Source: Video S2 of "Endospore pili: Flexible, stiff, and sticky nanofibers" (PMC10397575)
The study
Bacillus paranthracis NVH 0075/95 (formerly B. cereus) spores carry protein fibres called endospore appendages (Enas): long S-type and short L-type. The authors compare wild-type spores with mutants lacking one or both types, or lacking the exosporium (outermost loose spore layer), using video and optical tweezers.

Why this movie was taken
It shows the double mutant Δena1ABC Δena3 (S– L–), which has an intact exosporium but no S- or L-Enas. Spores in water settle on a glass coverslide, are watched for Brownian motion, and are probed with a 1064 nm laser trap. Imaging is bright-field, with a single panel and no fluorescent marker. No clock or scale bar is visible in the frames supplied; frame interval and scale are not stated.

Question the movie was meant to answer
How do spores without Enas behave on glass and towards neighbouring spores, and how do they respond to the optical trap?

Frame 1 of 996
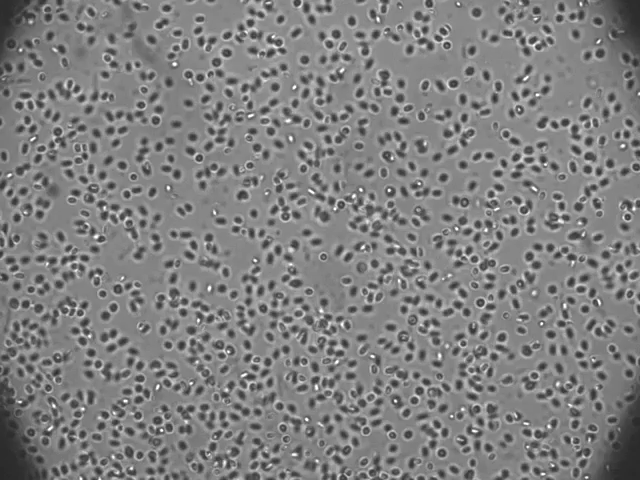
These are dormant Bacillus endospores: each has a dehydrated core wrapped in cortex and coat, inside a loose exosporium. They have no flagella and almost no metabolism, so any movement in water must come from thermal collisions, flow, settling or the trap. In the parent strain, S-Enas are connected to the coat and pass through the exosporium, while L-Enas emerge from the exosporium itself (PMC8619143). This mutant makes neither, leaving the exosporium as its contact surface. The experiment asks whether that surface alone holds spores to glass or to neighbours, or whether the trap can pull them free.

The spores have already gathered near the coverslide as a crowded but uneven layer. Most remain individually resolved with water between them, though pairs and small clusters occur. Oval profiles are probably spores lying on their sides, and round ones spores standing on end or tilted. Their dark, ringed or bright appearance comes from refraction and varies with height and tilt, so it does not by itself show germination.

Near mid-field, one small, round, ringed spore stands apart in an open patch. A spore held end-on in a trap would look like this, but so would a free upright spore, and a single frame cannot tell them apart. It also cannot separate adhesion from crowding: linked spores should move together, and unattached ones should jitter independently.

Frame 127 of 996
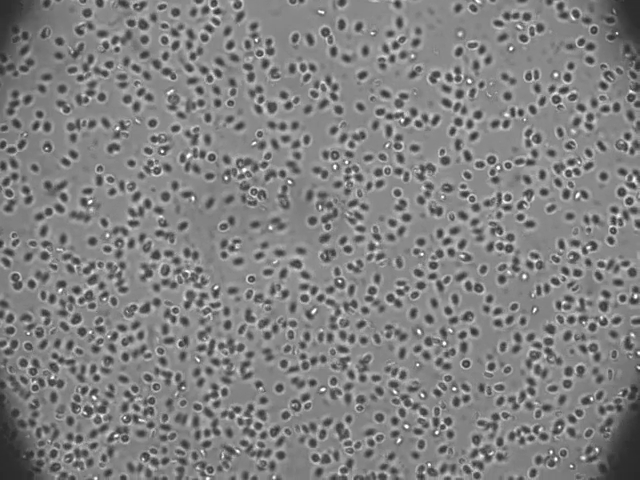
The trap is holding one Ena-less spore while the layer is moved past it. The small, round, ringed spore near mid-field stays put for the first 20 or so frames, when nothing drifts and its neighbours jitter by a typical tenth to a fifth of a spore length. It then keeps the same position as the layer slides away by about 14 spore lengths at a nearly constant speed, with the heading bending on the way. Its ring blurs or brightens when other spores run into it and then sharpens again in place, as expected of a real spore changing height rather than a fixed mark in the optics. The round profile fits end-on alignment; rod-shaped bacteria in a single trap stand along the beam (PMC5159804).

Unheld spores are meanwhile drawn in. At several spore lengths from the trap they creep toward it from all sides, hardly at all while the layer is still and more clearly once it moves. This reach is far longer than a focused beam's direct pull, so laser heating of the water probably drives part of it. Some arrivals smear or go out of focus at the trap, leaving haze and open water that are carried off with the layer.

Elsewhere, many spores change spacing and tilt independently, so their exosporia do not lock them to glass or to each other, although some barely move.

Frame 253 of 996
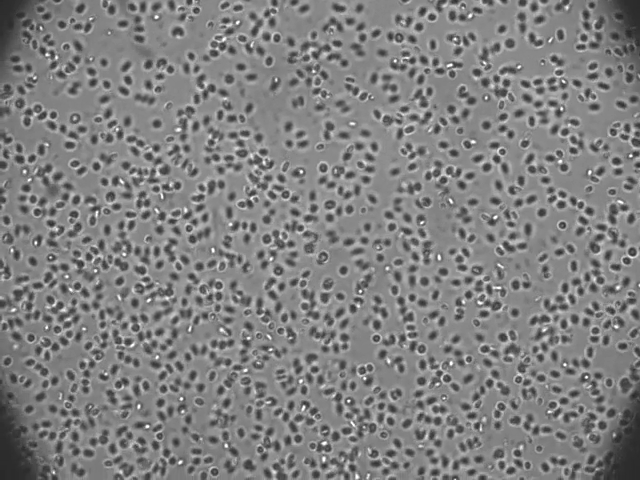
The trap keeps its Ena-less spore while the layer passes, and the layer proves to contain two kinds of spore. The crowd travels about 16 more spore lengths, changes heading partway, and keeps a nearly constant speed. Roughly a quarter of the spores hold their place relative to one another to within about a tenth of a spore length over 100 frames, while others wander by half a spore length or more. The still ones are probably attached to the glass by their exosporia. Because they travel rigidly with the drift, the stage is moving rather than the water.

Among the loose spores, neighbours change partners and tilt, and the compact central group stretches as it travels. Thermal jostling and a slow inward creep toward the trap both contribute.

At the trap, incoming spores repeatedly crowd over the held one, which shows as a smeared or double profile and then, in clearer moments, as a single round ring at the same site. I cannot say that it is always the same individual. The sparse patch that drifts away is best read as a wake: loose spores were collected or pushed aside there as the layer passed the trap, and thermal motion then blurs its edge.

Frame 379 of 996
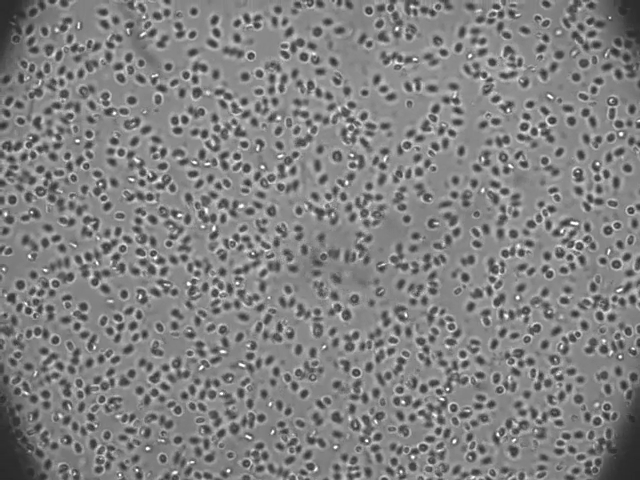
The trap continues to hold an Ena-less spore and to clear the loose spores around it. The ringed profile comes back sharply at the same site around frames 317–331 and again near 379, after spells when arriving spores smear over it. Loose spores at three to six spore lengths creep inward from all sides, and at the trap some are probably lifted or pushed along the beam, because they become streaked and leave a dark, hazy shadow. As the layer drifts, that haze and the thinned patch are carried away and new ones form at the trap.

The spores that keep rigid spacing behave differently. A small set of dark oval spores slides directly under the trap site around frame 299 and leaves it with its arrangement largely unchanged. Their hold on the glass is therefore firm enough to survive this pass, even though their neighbours are removed. Without Enas, the exosporium is the likely contact.

The drift slows briefly near frame 350 and then resumes. Away from the trap, loose spores jostle and turn individually, and one crowded group keeps rearranging as it travels, which argues against rigid links between its members.

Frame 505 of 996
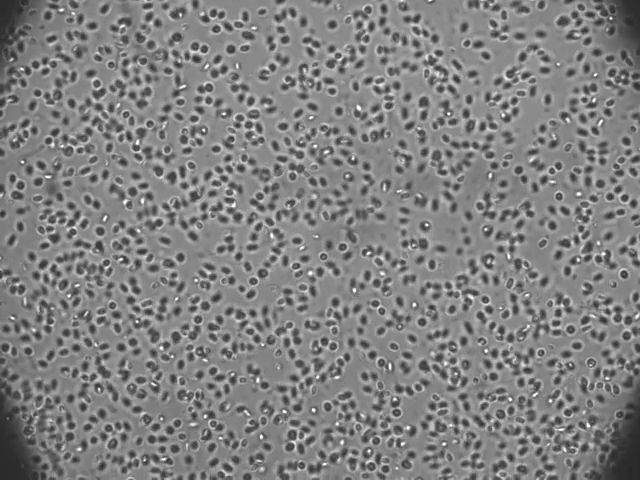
The trap separates loose Ena-less spores from attached ones. Around frames 385–443 the held, ringed spore passes over a pair of dark ovals lying on the glass; afterwards one oval remains at exactly its former place and tilt, alone in cleared water, while its companion is gone. About nine in ten of the spores that were still in the previous interval are also still in place now. Exosporium contact therefore seems to fix a minority of spores for hundreds of frames, and this sweep of the trap does not dislodge the one it crosses. How strong that contact is remains unmeasured, since the focus may sit above the glass.

Loose spores keep creeping inward from several spore lengths away. From about frame 425 they crowd the site, where the held spore shows as a broad or bright-centred, overlapping profile, and near 500 a single clean ring is there again. The layer is first carried sideways and then turns, while the older sparse patch travels with it as a wake and jostling spores blur its border.

One crowded knot survives the journey while its members shift. It could reflect weak exosporium contacts, a few glued members, or simply slow dispersal.

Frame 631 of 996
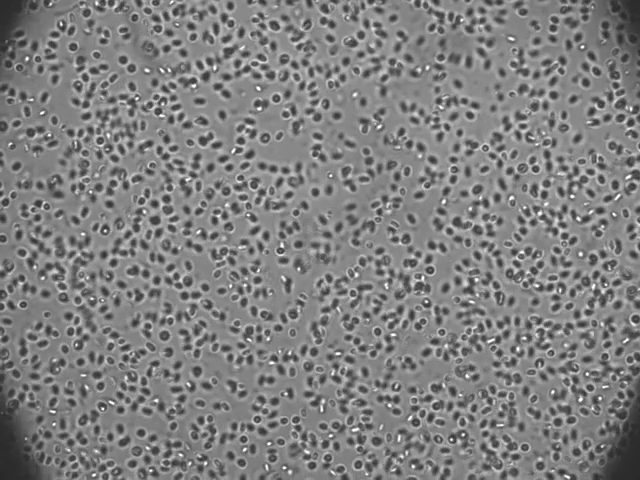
The trap still holds an Ena-less spore while loose ones are gathered to it and left behind as a hazy wake. A single ringed spore is clear at the same site from about frame 500 to 565, while the layer slides past along almost one heading for roughly 16 spore lengths. Arriving spores then pile over it, giving a smeared knot with faint overlapping rings, and only a weak round profile shows through near the end. The pile probably contains spores stacked at different heights along the beam, though single arrivals are hard to follow.

Haze from earlier pile-ups travels off with the in-focus spores at the same pace. Spores at another height keeping step with those on the glass fits stage movement, since flow along the glass would carry different heights at different speeds.

Spores that keep rigid spacing, about a quarter of those in view, stay put as the trap passes. One dark oval is buried under the pile around frames 573–577 and emerges in the same place once the pile moves on. Around it, loose spores change spacing and tilt and edge into the open water, so attachment by the exosporium is real for some spores and absent for many.

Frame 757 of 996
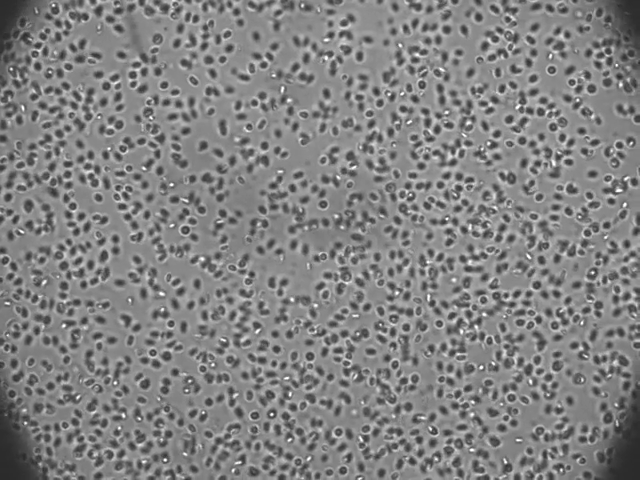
The trap goes on holding an Ena-less spore, and the pull on loose neighbours remains strong. The ringed spore is sharp at the site around frames 643–665, again near 703–709 and at the end, with crowded or blurred spells between. Meanwhile the layer first continues along its old heading and then turns through roughly a right angle without slowing. Loose spores three to six spore lengths away creep inward by about a tenth of a spore length in ten frames. Those that reach the site streak or dim beside a dark haze, so some are probably lifted out of focus. The haze then moves off with the layer, and a second smeared row of spores forms in its place.

By the end, the older haze is fainter, and in-focus spores stand among it. Displaced spores may be settling back, or neighbours diffusing in.

A dark oval spore attached to the glass slides straight beneath the held one around frame 733 and comes out the other side unmoved. Many neighbours elsewhere also keep their arrangement. Some of these are attached, so a stable pattern need not mean that spores are bound to each other.

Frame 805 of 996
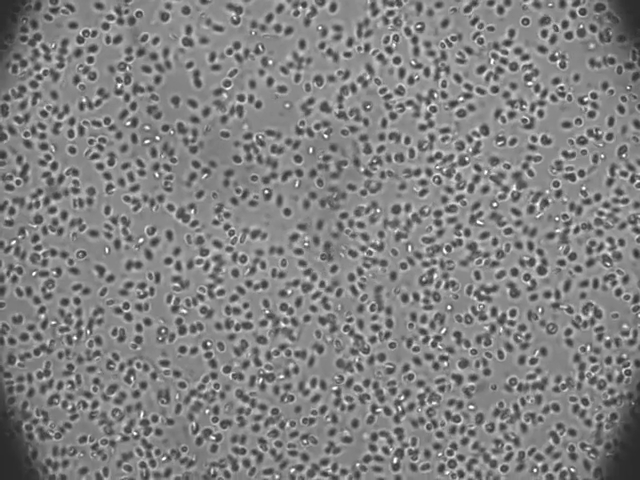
The trap keeps an Ena-less spore in place as the layer swings round it. The layer covers six or seven spore lengths at its usual speed, first sideways and then, after a turn of about a right angle, along a new heading. The profile at the site is bright and crowded early on, a ring in the middle of the interval, and a dark ring beside smeared neighbours at the end. Loose spores still creep toward it from several spore lengths away.

Most neighbours away from the trap keep their local arrangement as they travel. A share of them are probably fixed to the glass by their exosporia, because a quarter of the spores hold rigid spacing over longer spans too; others may only be diffusing slowly near the wall. A retained pattern over so short a time therefore does not show that neighbours are bound to each other.

Many spores still change tilt, some flashing bright and others becoming ringed, so thermal collisions can rotate loose spores even where their net displacement is small. Mid-field, the smeared row left by earlier arrivals spreads and fades as it is carried off, while a smaller smeared group gathers beside the held spore.

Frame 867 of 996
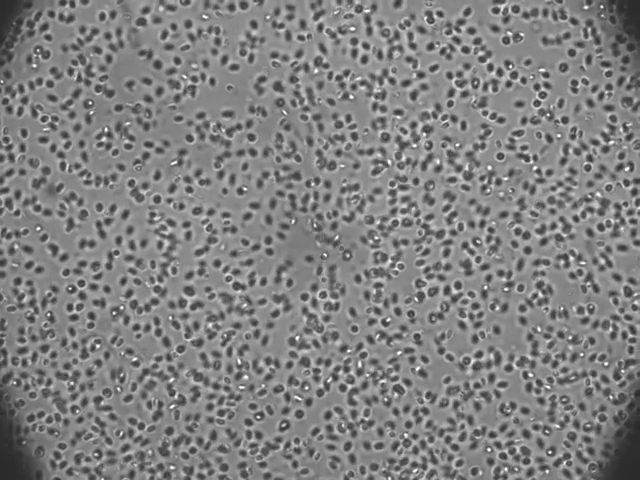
The trap draws loose Ena-less spores inward strongly enough to keep a clearing open around it. At three to six spore lengths they creep in by more than a tenth of a spore length every ten frames, and near the site they vanish into a dark haze. The layer slides past by about eight spore lengths and swings through roughly a right angle, yet open water is renewed beside the same spot while older haze trails off with the drift. Such long reach, from both upstream and downstream, points to warmed water rather than to the beam's direct pull: around other laser-heated spots, water near the surface flows toward the heat and rises above it (PMC8012589). Here that remains probable, since no temperature is measured.

The held spore shows as a small ring early on, then as a broad oval ring, then very faintly, and at the end as a bright-centred profile at the same place. Other spores joining or tilting it would explain this, and one may have replaced another. Small bright or ringed spores line up in a slanting row beside it, probably tilted or raised as they are drawn in.

Away from the site, many neighbours keep their arrangement, some probably because they are attached to the glass.

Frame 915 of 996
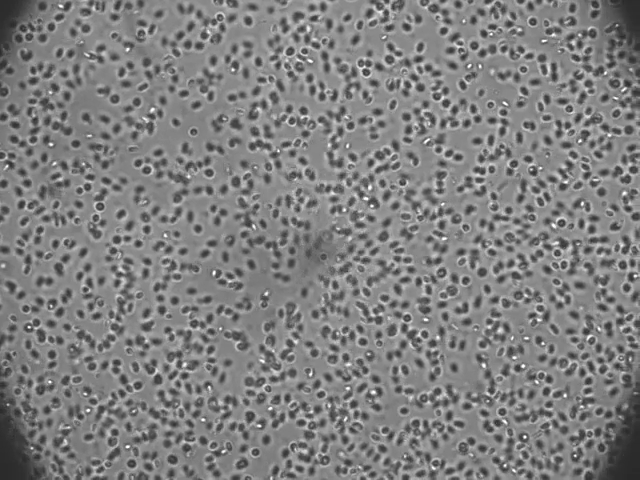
The trap holds its Ena-less spore as the clearing around it fills from upstream. The profile at the site is bright-centred at first, is crowded by a row of incoming spores around frames 877–881, then becomes a clean, small ring from about 883 to 903 and is still visible as a dark ring at the end. Over the interval the layer slides past by six or seven spore lengths, first obliquely and then sideways. Ringed spores elsewhere travel with the layer, so staying put is not normal for an unheld spore.

This is a continued hold at a site that has rarely been empty rather than a new capture, although spores may have exchanged places during the crowding.

Loose spores are pulled in over a wider zone than before, clearly so at six to ten spore lengths. Open water trails away along the drift, while incoming spores crowd the upstream side and a dark haze deepens beside the held spore, probably from others lifted out of focus. These spores' exosporia evidently do not anchor them. Attached spores, which keep their exact spacing within the moving layer, are the exception. Release is not seen.

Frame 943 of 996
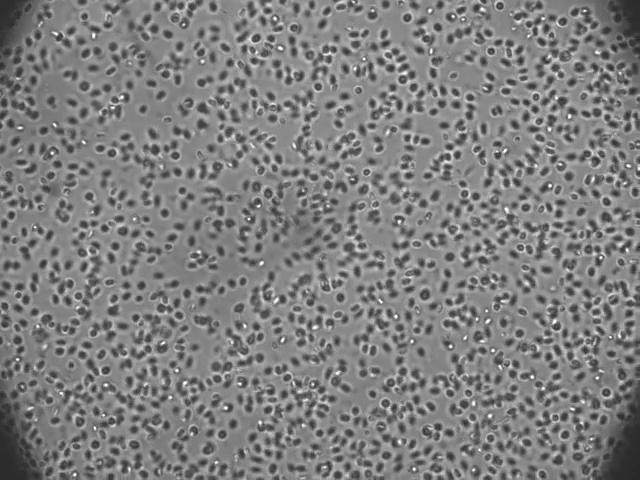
The trap's Ena-less spore is overrun by incoming spores and dims, but it does not leave. The ring is clear at first, while the layer slides obliquely past by about four spore lengths in the interval. Other spores then crowd over the site, with two bright specks beside the ring around frames 933–935. By the end only a weak ring remains, at exactly the same place. Its sharply focused neighbours show that the whole view has not lost focus, so the held spore has probably been pushed along the beam by the arrivals; an exchange with one of them is also possible. No departure is visible.

Around the site, loose spores continue to creep inward from as far as ten spore lengths and fill part of the clearing, while the dark haze moves off with the layer and spreads. Spores beside the haze form slanting rows, perhaps drawn out by inflow and drift past the trap.

Farther away, a compact group of about four spores travels together while its members' tilt and brightness vary. Attachment of some members to the glass, weak contact between exosporia, or slow diffusion could each preserve it over this short interval.

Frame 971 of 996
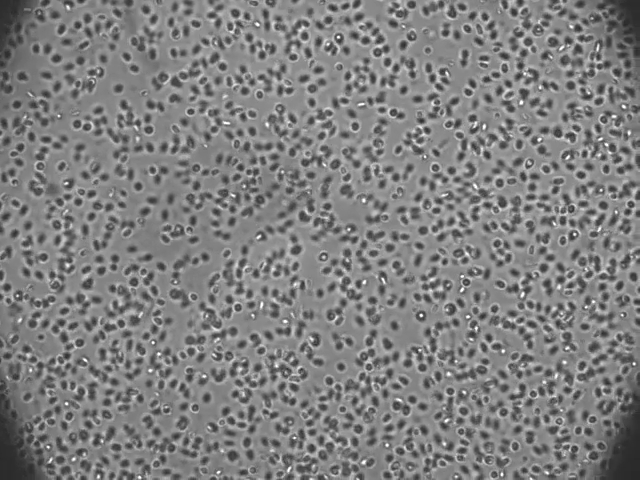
The trapped Ena-less spore comes back into focus where it dimmed, so the earlier fading was probably a change of height and not an escape. Through the first part of the interval the site shows only a faint outline, then bright specks as other spores pass through. From about frame 959 a single round, ringed spore stands there sharply, alone in open water, and keeps its position while the layer moves another spore length or so. Over the whole interval the layer slides by about four. Exchange for a different spore during the faint phase cannot be excluded.

Loose spores are still drawn in from several spore lengths away, but few now lie close to the held one. The older haze drifts off with the layer and fades among increasingly resolved spores, as settling or diffusion would produce.

The compact group of about four still travels together, its members shifting and tilting. Attachment to the glass or weak contact between exosporia remains possible without Enas.

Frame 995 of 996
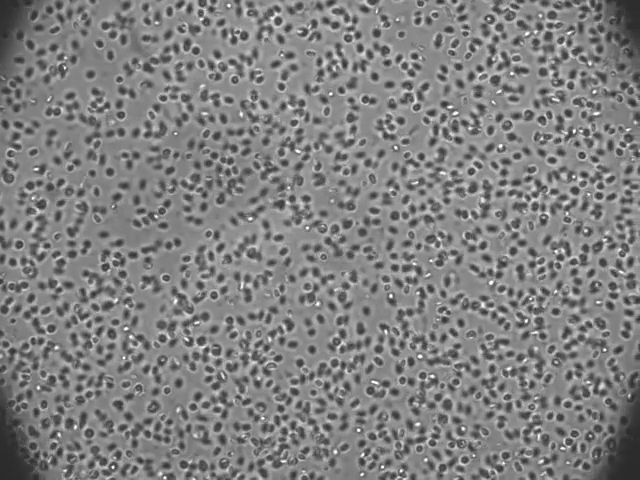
The trap keeps its hold on an Ena-less spore to the end of the movie. The small, round, ringed spore stays at the same site while the layer slides obliquely past by about three spore lengths. Its image becomes faint around frame 973, then broad and crowded from about 979 to 989, and sharpens again in place. It probably shifted along the beam axis as another spore entered the trap, though replacement remains possible. Fading of the ring therefore need not mean escape, and no release is shown.

The open water beside the site is carried downstream and narrows, while incoming spores crowd closer to the held one. Away from the trap, many neighbours and a compact group of several spores travel with little change in spacing, though their tilts vary. About a quarter of the spores have kept rigid spacing over the last hundred frames and are probably attached to the glass; the rest still wander.

Without Enas, then, a free spore can be held against a moving layer, while a minority stays fixed through its exosporium. The force that would detach an attached spore is not measured.

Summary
Dormant Bacillus spores lacking S- and L-Enas lie near the glass as a crowded, mostly dispersed layer. A trap near mid-field already appears to hold one end-on spore in frame 1, and a held profile recurs at exactly that site to frame 995. After about 20 still frames, the stage carries the layer past it at nearly constant speed, for roughly 125 spore lengths in total, turning several times. The ring blurs, broadens or brightens when other spores run into it and then recovers, which fits a spore changing height and not a mark in the optics. Spores may have exchanged places while crowded, and neither first capture nor release is shown.

Loose spores creep toward the trap from ten or more spore lengths away, pile up and go out of focus. Each pile leaves haze and thinned water, which the layer carries off as a wake. About a quarter of the spores instead keep their place in the layer to within a tenth of a spore length over 100 frames, and are probably attached to the glass.

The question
Largely answered for this strain. Spores without Enas stay mainly separate: touching neighbours share only a small part of their jitter. Many diffuse and tilt freely, and a free one can be trapped and held against the moving layer. A minority is fixed to the glass through the exosporium, and the trap passes over such spores without dislodging them (385–443, 573–583, 733). In other work, spores without Enas stuck to glass as well as wild type did, whereas spores lacking the exosporium stuck least (PMC12628813). The movie does not measure adhesion strength, and without a confirmed wild-type movie it cannot assign any behaviour to Ena loss.

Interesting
1. Loose spores move inward from upstream and downstream alike, by about a tenth of a spore length in ten frames at three to six lengths, but hardly at all while the stage is still (1–19). That reach exceeds the beam's direct pull. Heated water flowing in along the glass and rising at the focus, as at other laser-heated spots (PMC8012589), would explain both the inflow and the haze. High confidence in the inflow, moderate in heating. Vary laser power and chamber depth, and switch the trap off with the stage still.

2. Still and wandering spores coexist, and about nine in ten still ones remain in place 100 frames later. Variation in exosporium integrity or in contact area could decide which spores stick. High confidence in the two behaviours, low in the cause. Trap still spores one by one at rising power, then image their exosporia.

3. Touching spores show only weakly shared motion (correlation about 0.2, against 0.03 for distant pairs). Weak attraction between exosporia could do this, as could water dragged between close spores. Low confidence. Compare pairs at several salt concentrations and in exosporium-deficient spores.

